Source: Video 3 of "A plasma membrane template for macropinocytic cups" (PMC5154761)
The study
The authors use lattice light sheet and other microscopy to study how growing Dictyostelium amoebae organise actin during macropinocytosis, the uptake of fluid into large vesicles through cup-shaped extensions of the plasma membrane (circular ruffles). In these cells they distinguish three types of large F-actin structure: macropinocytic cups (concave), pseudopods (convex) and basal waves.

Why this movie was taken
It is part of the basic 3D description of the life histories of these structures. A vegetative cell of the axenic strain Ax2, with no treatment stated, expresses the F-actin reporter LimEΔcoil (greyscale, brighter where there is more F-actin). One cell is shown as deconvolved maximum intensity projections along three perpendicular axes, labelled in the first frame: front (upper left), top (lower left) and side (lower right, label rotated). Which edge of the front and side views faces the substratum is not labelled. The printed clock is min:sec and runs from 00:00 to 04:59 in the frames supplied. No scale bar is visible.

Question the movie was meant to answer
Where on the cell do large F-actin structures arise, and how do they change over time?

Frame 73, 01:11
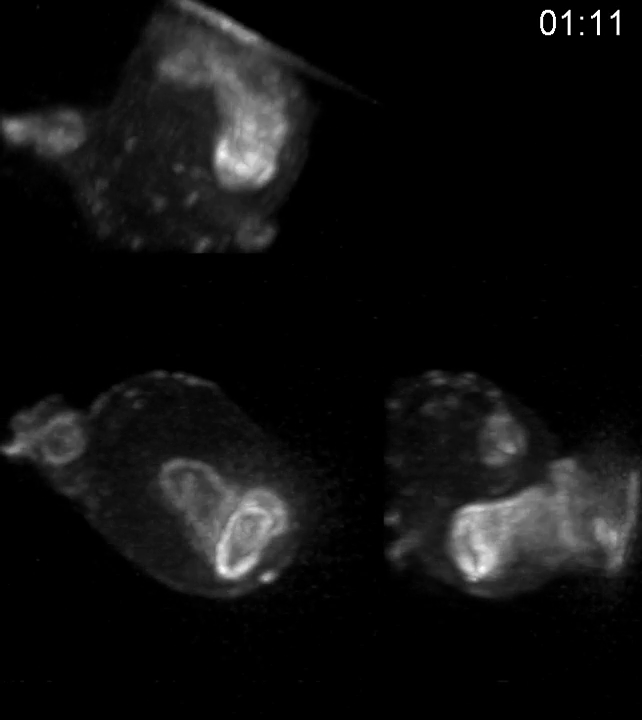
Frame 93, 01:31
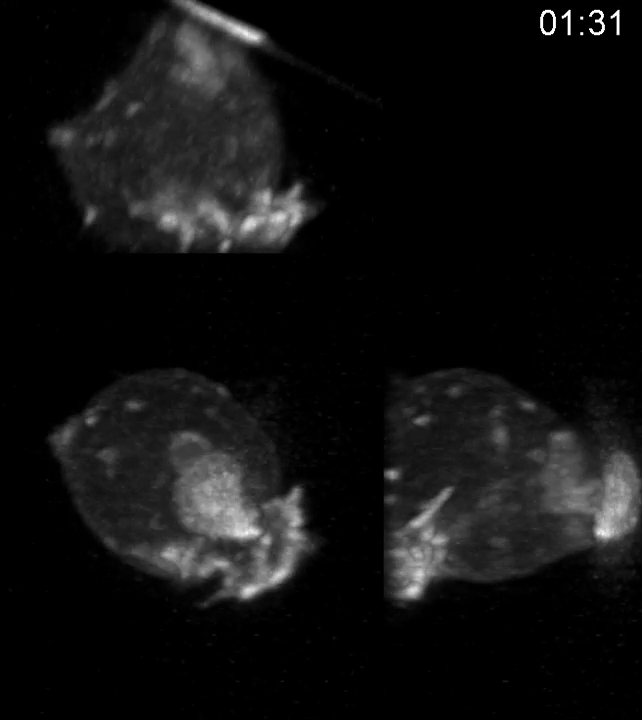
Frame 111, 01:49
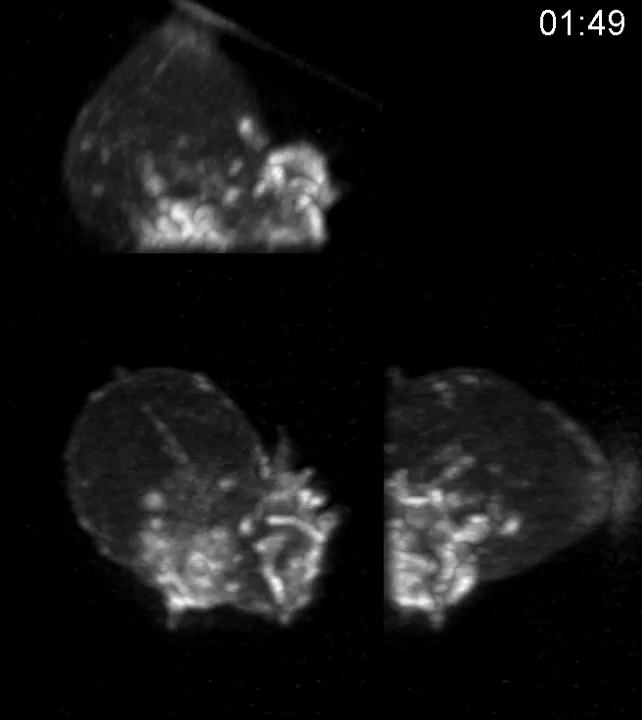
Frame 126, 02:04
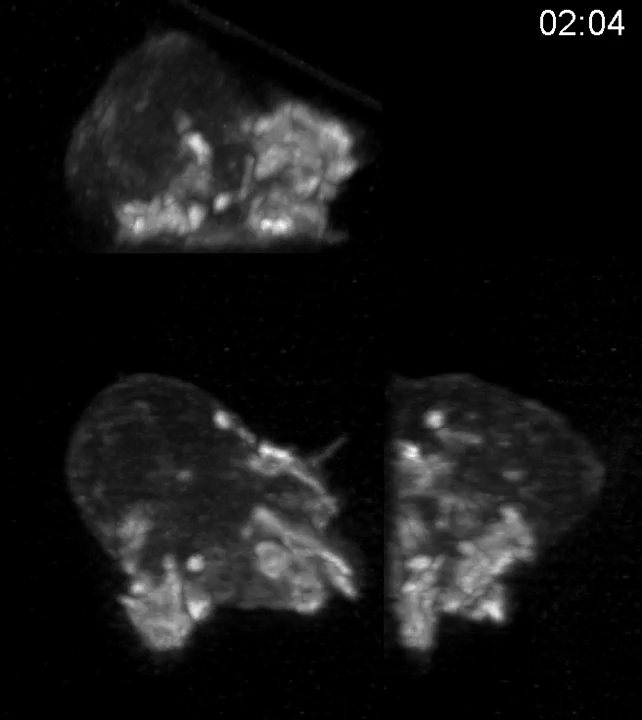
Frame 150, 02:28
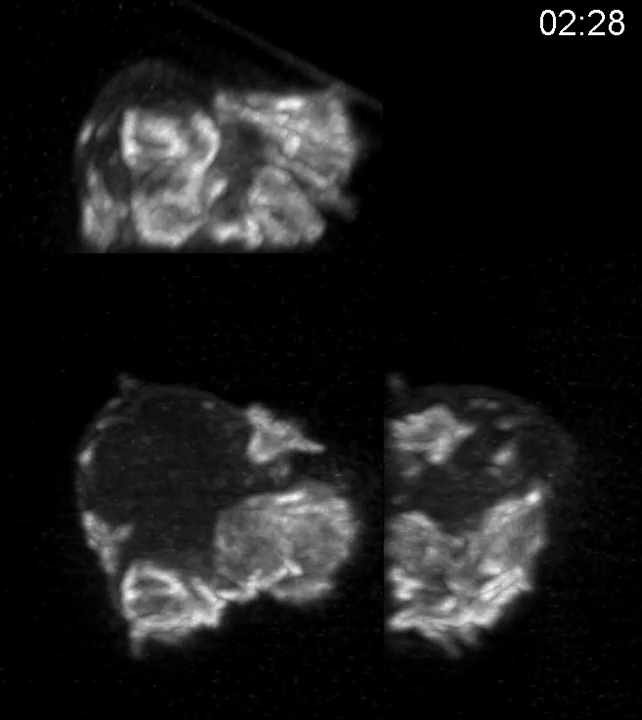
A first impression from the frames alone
Large actin structures seem to alternate between the base and the upper cell, with each basal burst beginning beneath an upper structure near its end. Seen: basal ruffles start at 01:14 beneath the deep cup just before it fades (01:18-01:28). The base is nearly free of dense actin around 03:13 while actin stands higher up. Actin reignites at the base at 03:40, on the flank whose upper sheet had faded by about 03:24. Inference: the two domains may compete for a shared pool of Arp2/3, SCAR or Ras activators, or an ending cup may release local inhibition. There are only two cycles, and the order differs: in the first, basal growth slightly precedes the loss above.

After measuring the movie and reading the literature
Actin leaves the cell base, then restarts there
In one feeding amoeba the underside lost its dense actin twice as actin lay higher up, and twice restarted there near the end of an older structure, but the source paper already shows ruffles starting low and sweeping up, and no test here shows that top and bottom compete.

First, what could not be tested. Whether base and top compete, and whether the climbing actin is the same structures moving, needs signalling markers and 3D tracking in many cells. Only projections exist here, and no calls remain. The cause is therefore open.

What is seen concerns one growing Dictyostelium cell. Its base loses dense actin twice, at frames 60-75 and 181-218, in both views, and restarts at about frames 76-82 and 217-220. The first restart begins beneath a deep cup before it dims. The second comes 10-15 s after the sheet on that flank fell, and while another cup fades elsewhere. Of four endings scored, two have a lasting burst below and two do not.

Strict alternation fails. The upper cell is never silent, and in the front view its dense area is equal whether the base is silent or not. Base and upper rise and fall together in frames 1-72 (not significant) and 233-301. The negative side-view correlation in frames 73-232 is absent in the front view and uncorrected. The lagged pattern, base low 24-32 s after upper high, has p=0.08.

The simplest account, about 60% likely, is transport. The dense band's lower edge lifts off the base before both silences, and its upper edge rises on the right flank after the first restart; the speed is only rough. Of three other movies measured, Video 1 shows a similar rise and Video 7 a spreading basal wave instead; both have opposite base and upper trends, while Video 6 has parallel ones. Transport does not explain why both restarts come near the end of an upper structure, so competition keeps about 25%, helped by Video 7 and the paper's statement that a basal wave suppresses other structures.

Cautions: display gain jumps close to the second restart; the cell top is clipped around 01:07-01:50; the footprint shrinks in the second quiet period, so partial detachment could contribute, although drift is small.

The source paper largely has this. Figure 1C is this event, and the text describes a ruffle starting low and sweeping up. A later paper reports domains moving over the surface and about 2.7 coexisting per cell, which weighs against exclusion. What is left is the timing of two restarts in one cell, not found in the passages read. Figures 2-7 were not opened.

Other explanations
1. COMPETITION for a shared pool, about 25%. Needed tests: Ras/PIP3 or SCAR co-imaging and many cells; not possible here. FOR: both restarts overlap the loss of a structure above (the second overlaps the lower-left cup, not directly below it); negative r in Videos 1 and 7; the paper says a basal wave suppresses other structures; a published model has mass conservation. AGAINST: equal upper area in base-silent and other frames; positive r in frames 1-72 and 233-301 and in Video 6; base and upper both rich around 02:04-02:40.
2. LOCAL RELEASE beneath an ending cup, about 5%: 2 of 4 endings scored fit, 2 do not.
3. CHANCE timing among several structures, about 10%: lagged p=0.08, two restarts only.
4. ARTEFACT: clipping, gain and footprint change affect sizes; under 5% for the silent windows themselves, as drift is small, though partial detachment was not excluded and could contribute.

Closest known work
Nearest: PMC5154761 (source, passages and Figure 1 opened). Same event; basal start, upward sweep and wave suppression are reported. Left as new: only the timing of 2 restarts and 2 silent windows in one cell.
PMC7614961 (passages read): domains move over the surface; lifetimes 30-130 s; about 2.7 domains at once; basal waves yield macropinosomes only if they escape up the side. Same: base-to-side movement. Differs: no base/top timing in the passages read; coexisting domains weigh against strict exclusion.
PMC8560551 (passages read): mass-conserving patch model; says a patch on one side excludes others, citing Helenius 2018, not opened. Same: competition idea. Differs: model.
PMC8479871 (passages read): PIP3 waves over the whole membrane in actin-inhibited cells. Differs: no ruffles.
PMC7616836 (keyword search only, no relevant passage). PMC4289068 (abstract in search only).

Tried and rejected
Strict exclusion: rejected (frames 1-72 and 233-301 positive, Video 6 positive). Local-release rule: 2 of 4 endings only. Lag scan with phase-randomised surrogates: p=0.083, 0.084. Fixed thresholds 70/100/130 and bands 25/35/50 px: no robust negative correlation in the front view; side view negative for frames 73-232, one-sided p 0.011-0.094, uncorrected. Cytoplasm normalisation: failed, level jumps between frames. Drift: small, but footprint shrinks. Not run: 3D tracking of cups, Ras/PIP3 co-imaging, more cells, remaining figures (call limit reached).

